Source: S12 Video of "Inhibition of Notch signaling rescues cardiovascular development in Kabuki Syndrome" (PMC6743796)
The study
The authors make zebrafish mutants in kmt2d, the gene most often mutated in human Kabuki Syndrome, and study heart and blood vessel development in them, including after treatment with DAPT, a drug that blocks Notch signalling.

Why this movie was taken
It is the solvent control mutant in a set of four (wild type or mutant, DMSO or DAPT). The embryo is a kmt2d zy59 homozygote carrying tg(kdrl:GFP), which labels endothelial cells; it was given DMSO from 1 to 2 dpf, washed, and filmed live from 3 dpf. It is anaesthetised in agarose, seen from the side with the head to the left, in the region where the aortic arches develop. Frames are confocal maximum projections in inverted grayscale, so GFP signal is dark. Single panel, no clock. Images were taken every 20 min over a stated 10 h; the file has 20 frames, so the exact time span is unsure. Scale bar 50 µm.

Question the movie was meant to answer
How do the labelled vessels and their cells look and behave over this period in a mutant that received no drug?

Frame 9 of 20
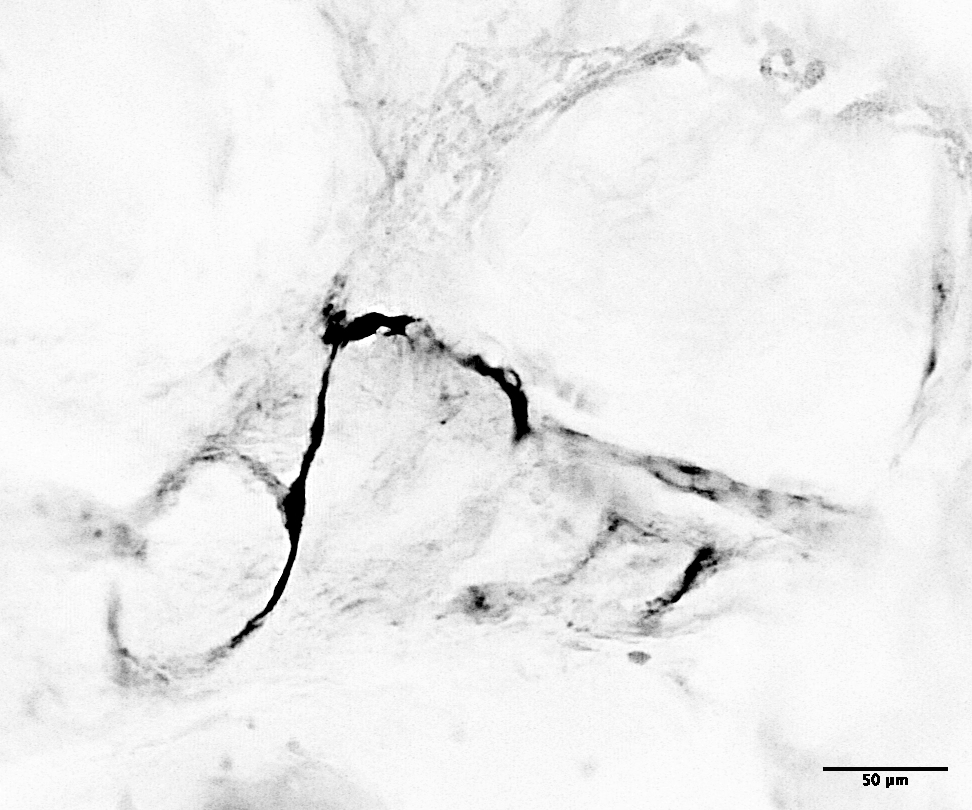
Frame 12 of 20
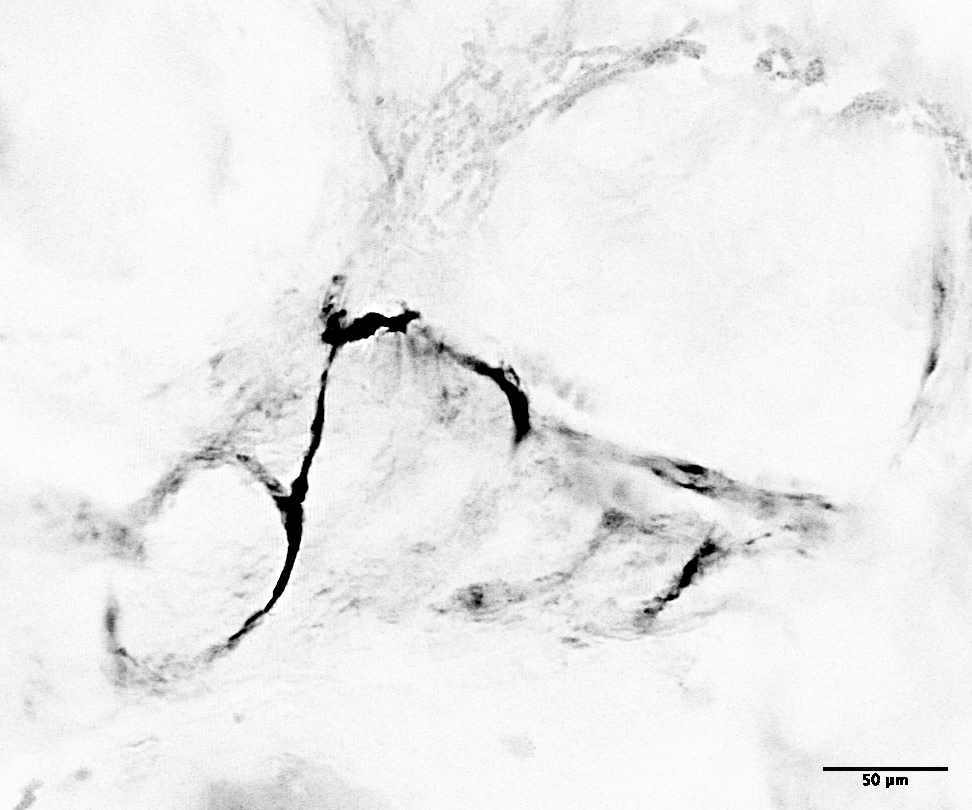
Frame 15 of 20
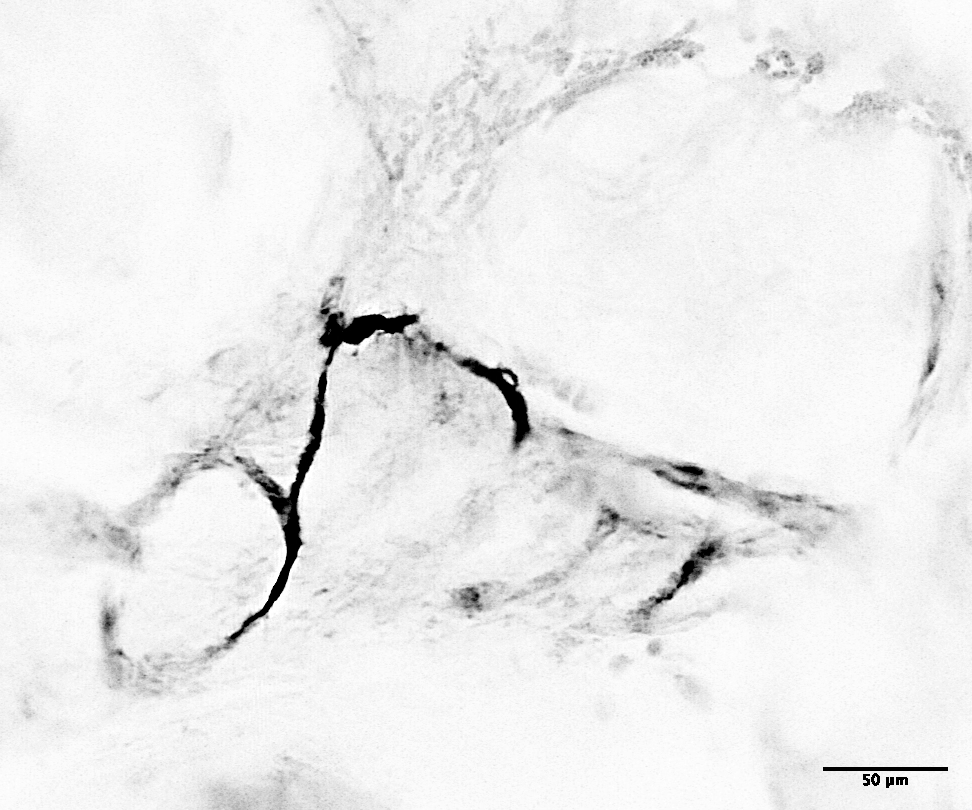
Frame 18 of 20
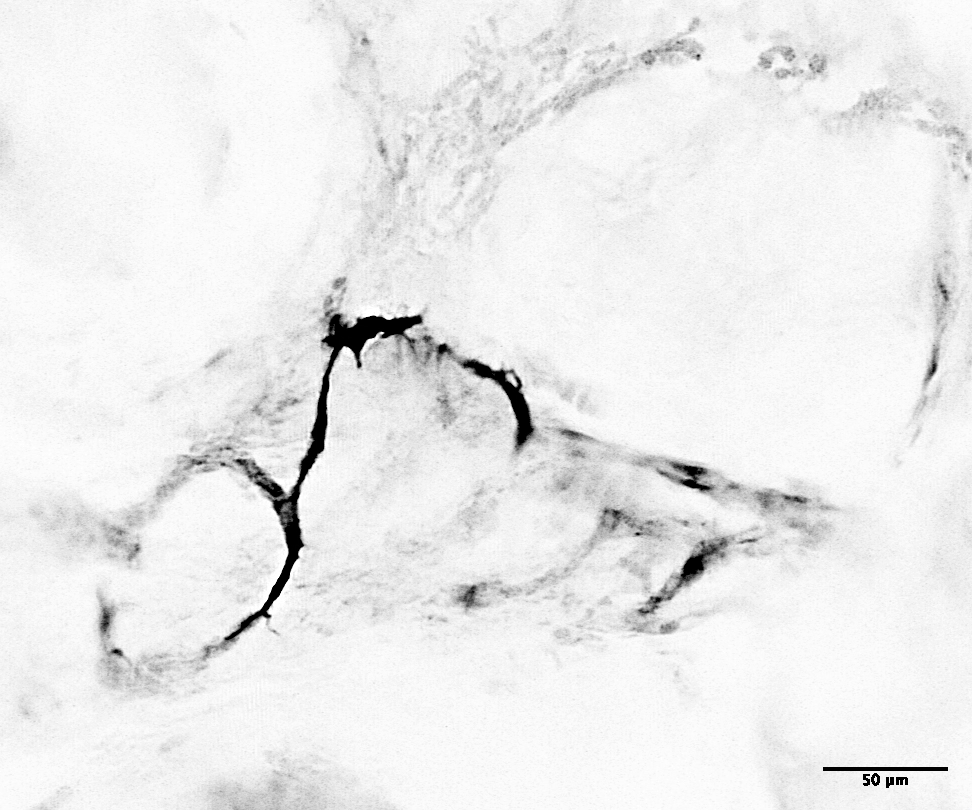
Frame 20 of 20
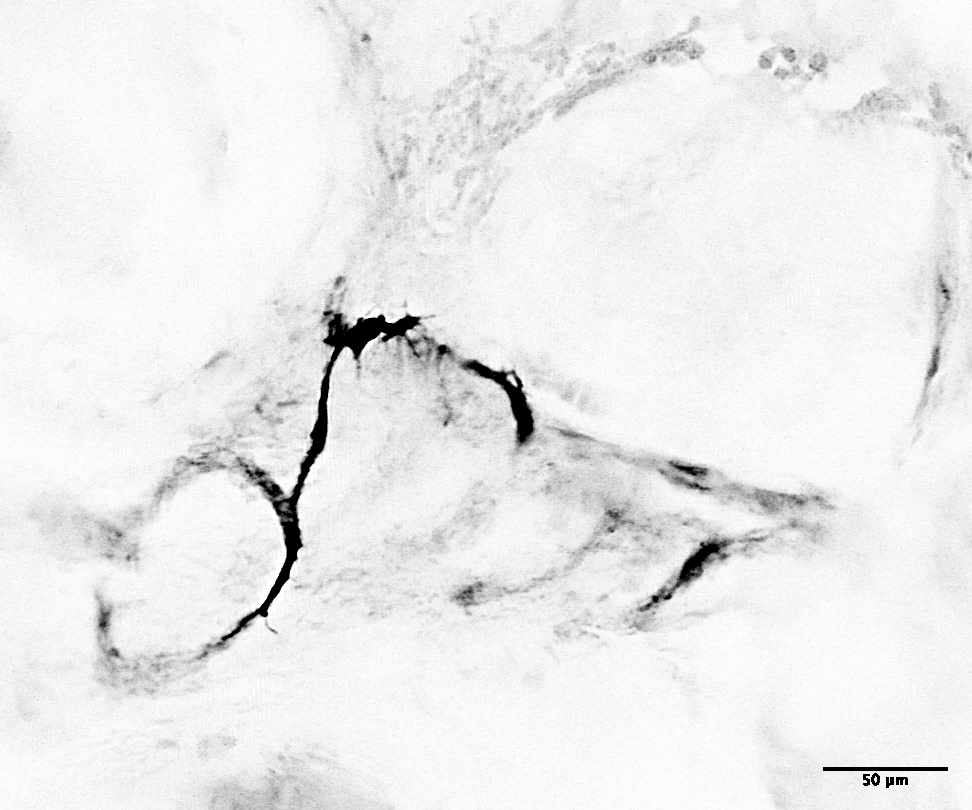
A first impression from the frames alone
A filopodium and a kink return at nearly the same point on the strand after about 3 h. Frames show a thin curved process at the kink in frames 6-7, its loss and a smoother strand by frame 9, then a new curled process at nearly the same place from frame 16, with a sharper bend from frame 17. The process precedes the bend in the second episode. Filopodia are known to adhere and exert force. Inference: a fixed adhesive or guidance spot, or a persistent cortical site in one cell, repeatedly recruits a protrusion that pulls the strand. A cell border lying at this point is another possible cause. There are only two episodes in one embryo.

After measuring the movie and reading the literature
Whisker regrows near one spot on vessel
In one kmt2d mutant fish a thin hooked whisker grew twice from places within a few micrometres of each other on a thin artery; the bend there was present all along, sharpened by only about four degrees with the whisker, and whether the whisker pulls on the vessel is untested.

What is missing first: no junction marker, no laser cut, no fast or 3D imaging, and one embryo only. Cell border, guidance cue and pulling force are therefore untested.

The strand is a thin vessel that the paper's Fig 9G labels AA1/ORA, in a kmt2d mutant without drug at 3 dpf. The first reader saw a filopodium and a kink appear together, vanish and return, and proposed that a fixed spot recruits a filopodium that pulls the vessel.

The filopodium is real and comes back: two long episodes, each about 10-11 µm at full length, at frames 6-8 and 16-20, well above background. Small spikes or stubs at frames 12, 14 and 15 show that the site was intermittently active in between. After registration the bases lie 3-4 µm apart in the image and about 2 µm along the strand.

The kink is weaker than it looks. The opposite edge of the vessel is bent by 25-35° in all 20 frames. Its fitted bend averages about 4° more in the 8 frames with the long process than in the 12 others, with overlap: frame 3 is high without a process, frame 20 is low with one. Its sagitta does not differ (5.59 versus 5.36 pixels, p=0.56). The larger change is on the process side, where a bulge of about 1.6 µm tracks local width (rho 0.96). Much of the sharpening is therefore a swelling at the filopodium's root, with a small bend change on top.

Evidence on pulling is mixed. In the first episode the opposite edge shifts about 0.4 µm toward the tip side and back. In the second it moves 1.4 µm the other way, within a steady drift of the strand. The processes are curved rather than taut. Timing does not settle it: stub at frame 14, bend rise at 15, long process at 16. In mutant S6 the corresponding artery is bent 36-46° in 9 of 9 measurable frames, 8 of them with almost no signal outside the elbow, so a bend there does not need a long filopodium.

The best reading is a locally active stretch of one endothelial cell at a standing bend; chance re-use is a serious rival, since about five other spurs occur on the strand. The recurrence was seen in 0 of 4 other movies opened.

The paper already reports dynamic AA1/ORA filopodia, and Fig 9G shows this one unremarked. Multi-cycle, hooked and junction-linked protrusions are known elsewhere. What is left is re-use of one site, twice, in one fish.

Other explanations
1. Fixed adhesive or guidance spot whose filopodium pulls the strand (first reader): ~15%. For: close bases; ~4° larger opposite-edge bend; 0.4 µm transient shift toward the tip in 1 of 2 episodes. Against: sagitta does not differ (p=0.56) and peaks at f10-12 with no long process; no shift toward the tip in episode 2; curved processes; high bend at f3 without one.
2. Fixed external cue without traction: ~10-15%. For: both point to the lower right. Nothing labels a cue; cannot be told apart from an intrinsic site.
3. Chance re-use of a site: ~15%. About five other processes or spurs are visible on the strand (f4-5 left edge, f4 right edge, and right edge near y 545, 557, 577 late in the film). A rough estimate gives ~3% for two events on ~130 µm of edge to fall within 2 µm, but the pair was chosen after viewing and sites are not uniform, so this is not a test.
4. One filopodium moving in and out of the imaged volume: ~5-10%. Depth not available; stubs at f12-15 speak mildly against it.
5. Noise, drift or duplicate frames: <3% for the process. Measurement error of a few degrees could explain part of the bend difference.
6. Tissue movement bends the strand: possible for the slow trend; neighbouring-tissue registration was unreliable, so untested.

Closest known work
Nearest: PMC6743796 (source, opened): dynamic filopodia on AA1/ORA in the same mutants, including this one in Fig 9G; left as new is only that 2 long filopodia in 1 embryo share a base within ~2 µm along the strand. PMC5651867 (opened): multi-cycle, bent myosin-X filopodia starting at nascent adhesions in cultured cells; the second cycle starts at the filopodial tip, not the base. PMC8960877 (opened): filopodia twist, buckle and exert traction in many cell types; covers hooked shapes, no vessel studied in passages read. PMC6119192 (opened): oscillating lamellipodia at zebrafish endothelial junctions, median 6 min; not filopodia, much faster. PMC6689027, PMC4528263 (listing only): pulling and filopodial adhesion; NRP1/CDC42 filopodial bursts.

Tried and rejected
Mask-based bends were contaminated by the base swelling and a broken mask at f6; replaced by opposite-edge fits at several thresholds. My own first reading, that the opposite edge does not change at all, was withdrawn: its fitted bend is ~4° larger with the process, although the sagitta is not. First process detector picked the strand edge and missed f16-20; rebuilt, though it breaks f8 and f16 into pieces. Ridge kymograph lost the upper strand at f16-19. Brightness step as border marker unstable. Tissue registration unreliable. S6 segmentation failed in 11 of 20 sampled frames, and its AA1 control region includes vessel trunk. A search of 6 queries found no matching paper; that is not proof of absence.

